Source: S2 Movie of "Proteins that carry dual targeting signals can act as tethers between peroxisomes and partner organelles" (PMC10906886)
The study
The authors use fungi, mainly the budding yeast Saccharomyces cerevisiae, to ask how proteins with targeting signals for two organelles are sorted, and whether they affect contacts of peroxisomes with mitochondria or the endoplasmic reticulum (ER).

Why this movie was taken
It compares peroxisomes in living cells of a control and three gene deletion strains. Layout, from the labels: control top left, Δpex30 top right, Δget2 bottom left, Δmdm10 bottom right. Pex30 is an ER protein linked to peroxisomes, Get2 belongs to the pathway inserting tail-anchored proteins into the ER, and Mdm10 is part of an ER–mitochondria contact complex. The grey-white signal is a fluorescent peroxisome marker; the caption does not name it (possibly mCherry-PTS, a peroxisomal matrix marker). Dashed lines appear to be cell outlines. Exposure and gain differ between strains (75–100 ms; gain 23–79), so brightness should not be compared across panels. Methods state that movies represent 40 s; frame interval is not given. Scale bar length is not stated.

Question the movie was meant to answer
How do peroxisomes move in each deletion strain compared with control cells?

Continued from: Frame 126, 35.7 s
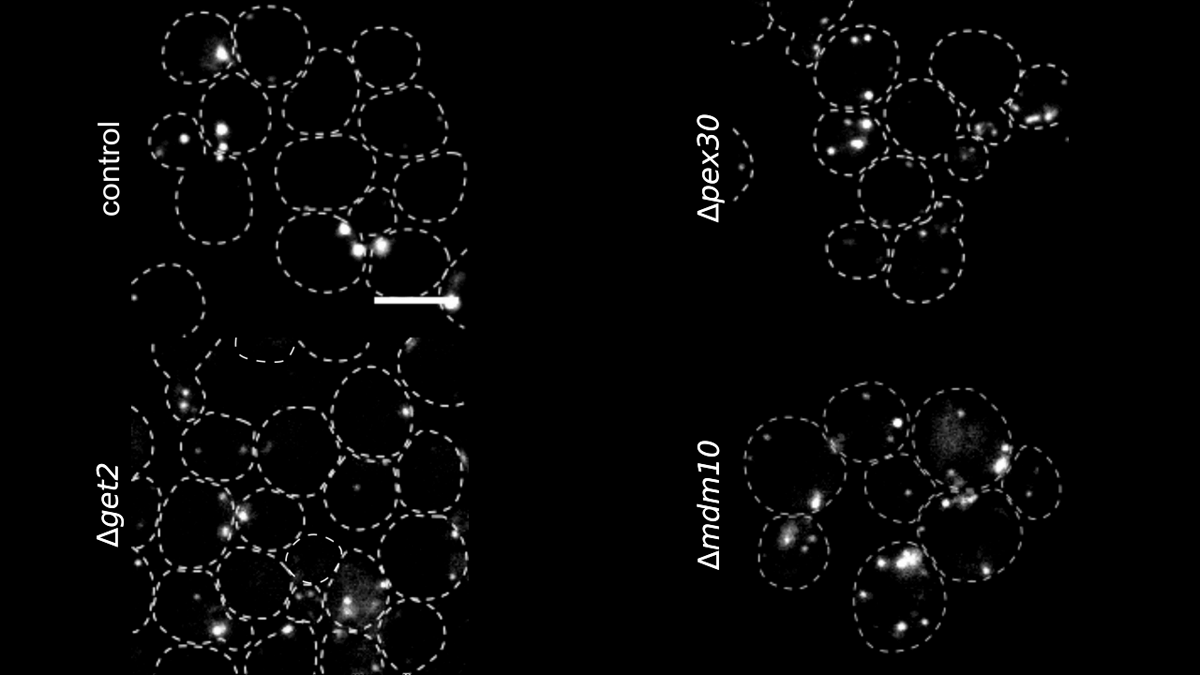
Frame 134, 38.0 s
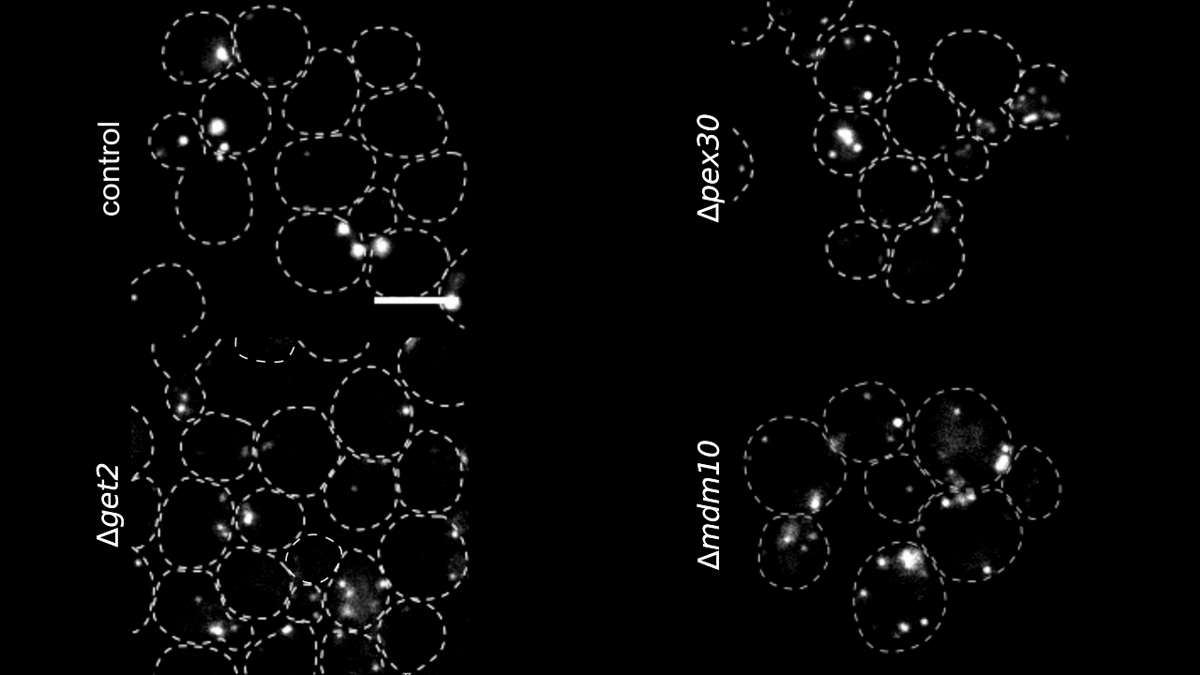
Peroxisomes in the hazy Δpex30 cell gather again after their widest spread. The one near the outer edge moves in beside the mid-cell pair by 37.1 s, they form a column by 37.7 s, and at 38.0 s a bright mass remains with smaller companions. Regrouping from so far apart keeps loose linkage or shared confinement plausible, although depth overlap contributes. In the far-side Δpex30 cell, the elongated basal group opens into several bodies.

In the lowest Δpex30 cell, a peroxisome drifts about a sixth of the cell's width to the neck of the probable bud, mostly from 36.0 to 37.1 s, then stays there. A short Myo2 pull is possible, but so is diffusion, and it is not seen crossing.

In hazy Δget2, internal peroxisomes crowd into a bright mass at 36.9 to 37.1 s and are separate again by 37.7 s, so gathering and loosening is not peculiar to Δpex30. In the small Δget2 cell, the pair that separated at the start draws close again, mainly because the upper member comes down.

The control mid-cell peroxisome edges back from the base, so its creep reverses, favouring slow wandering over motor transport. In Δmdm10, the lowest cell's cluster compacts and the hazy cell's upper peroxisome persists.

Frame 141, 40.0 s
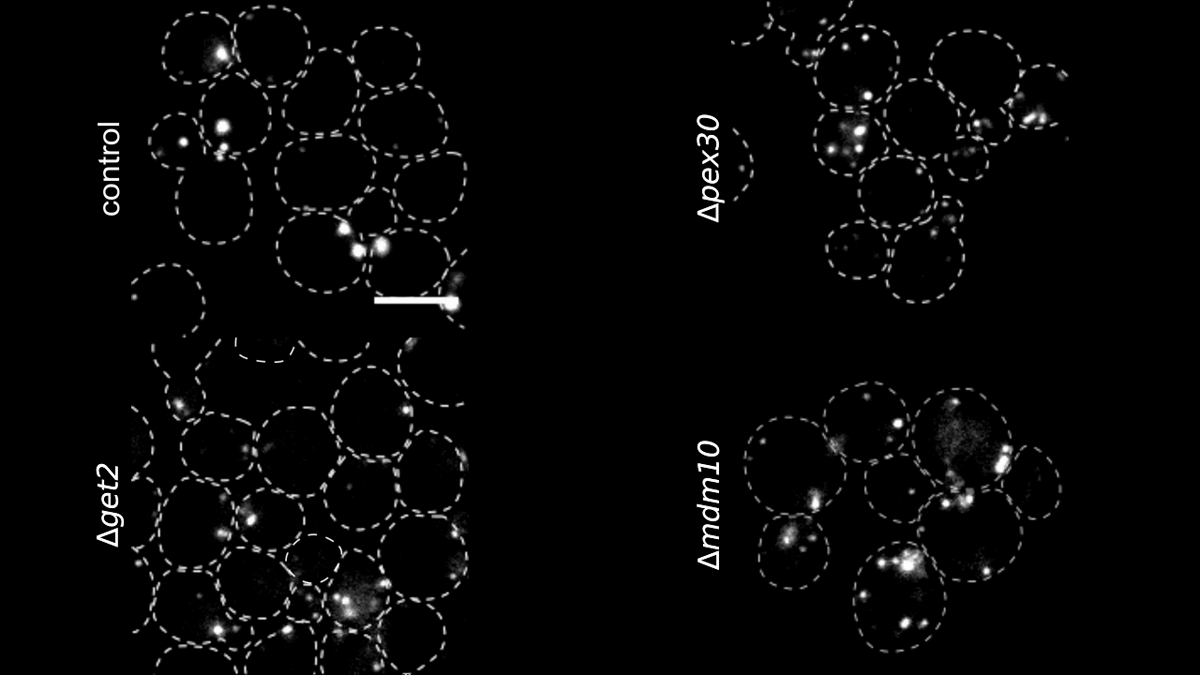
The small Δget2 cell's two peroxisomes meet again: the upper one comes down and overlaps its partner from about 39 s, after nearly the whole movie apart. Their separation was therefore a reversible wandering within one small cell, not a one-way transport; at this resolution the overlap does not show fusion.

Peroxisomes in the hazy Δpex30 cell complete one last cycle: they pack into a short column on one side by 39.4 s, then open into at least four bodies by 40.0 s. A companion near the opposite side hardly moves, so linkage is loose or does not include every organelle. In the lowest Δpex30 cell, the peroxisome at the neck of the probable bud stays there but dims after 39.4 s, so delivery is never seen.

The hazy Δget2 cell's upper internal peroxisome moves down to join the others. The hazy Δmdm10 cell's upper peroxisome moves slightly outward while the haze has lost most of its starting brightness, and the lowest cell's cluster loosens. The haze faded steadily over 40 s, and a stationary peroxisome in the same strain also dimmed, so bleaching explains part of the late fading. The control mid-cell peroxisome shifts sideways.

Over 40 s, most control peroxisomes stay confined, whereas mutant cells rearrange more, Δpex30 most widely, while many cortical organelles hold. Cell condition and peroxisome number may contribute alongside altered tethering.

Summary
Yeast peroxisomes are thought to balance anchoring (Inp1 bridges peroxisome and plasma membrane at the mother cortex, PMC7659723; ER and mitochondrial contacts may add to it) against Myo2 transport along actin into the bud. Over 40 s, local confinement dominated, with no visible delivery to a bud. Most control peroxisomes held position. One crept from 8.3 s, stepped to mid-cell at 12.0–12.6 s, drifted back after 21.7 s, and crept toward the cell's base (29.4–32.9 s) before edging back. In a small control cell, a dim peroxisome crossed between two others and a dim one later crossed back (7.4–8.9 and 33–34.3 s).

Δpex30 peroxisomes rearranged most widely. In one hazy cell they repeatedly gathered and spread (16.3, 20.6, 25.7, 32.9 s), resolving into at least five bodies at 34.9 s, so the dense masses were crowding rather than fusion; a far-side cell and tiny neighbours also kept rearranging. In Δget2, a pair in a small cell separated by 2.0 s and met again by about 39 s, and one peroxisome in the hazy cell moved out to an edge-bound neighbour (16.3–18.0 s). In Δmdm10, one peroxisome moved about a third of a cell width inward (16.3–20.6 s) and the lowest cell's cluster kept opening and closing, while many cortical peroxisomes stayed put. Many appearances and disappearances probably reflect movement through depth.

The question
The movie answers it partly. Typical displacement over about 2 s was near 1% of a cell width for control, about 2% for Δget2 and Δmdm10, and 4% for Δpex30, reaching about 9% in the hazy Δpex30 cell. Stationary peroxisomes in the mutants measured about 1%, so this is the precision limit. Lively Δpex30 movement appeared in most of its cells with visible peroxisomes, not only the hazy one, while every mutant also kept some peroxisomes in place, so no deletion releases them all. Control cells were not static: their mobile peroxisomes moved about 3% of a cell width in the same time.

The movie cannot show that the deletions cause these differences. It has few cells per strain, a single focal plane, and uneven exposure and gain, and the bright control organelles are easier to locate and perhaps likelier to be anchored than dim ones. Peroxisome number also differs: loss of Mdm10 raises it in other work (PMC6433259). Bleaching is clear in Δmdm10, where the haze lost about three quarters of its displayed brightness. Tracking in three dimensions across many cells is needed.

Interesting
1. Peroxisomes in the hazy Δpex30 cell regroup even after spreading across much of the cell (34.9–38.0 s), and internal ones in hazy Δget2 briefly crowd too (36.9–37.1 s). They may be loosely linked, share a moving membrane or occupy a confined region. Pex30 works at ER–peroxisome contacts (PMC8374871), and peroxisome–peroxisome contacts can form in yeast with high Pex3 (PMC12238565). The regrouping is fairly certain, its cause is not. Fast volumetric imaging with ER and mitochondrial markers, plus a viability dye, would test this.

2. Peroxisomes differ in freedom within one cytoplasm: the hazy Δmdm10 cell keeps its cortical groups while an upper peroxisome bobs in and out of view. This could reflect selective Inp1 anchoring independent of Mdm10. I am moderately sure of the difference and unsure of the cause. Imaging tagged Inp1 and deleting INP1 in this strain would test it.

3. Several excursions reverse: the wandering control peroxisome ends about a tenth of a cell width from its start, the control cell's crossing happens in both directions, and the small Δget2 pair reunites. Reversal fits an elastic tether, an attached moving organelle or confined diffusion better than one-way motor transport. The returns are visible, but they are few. Displacement analysis, mitochondrial co-imaging and actin depolymerisation could separate these explanations.

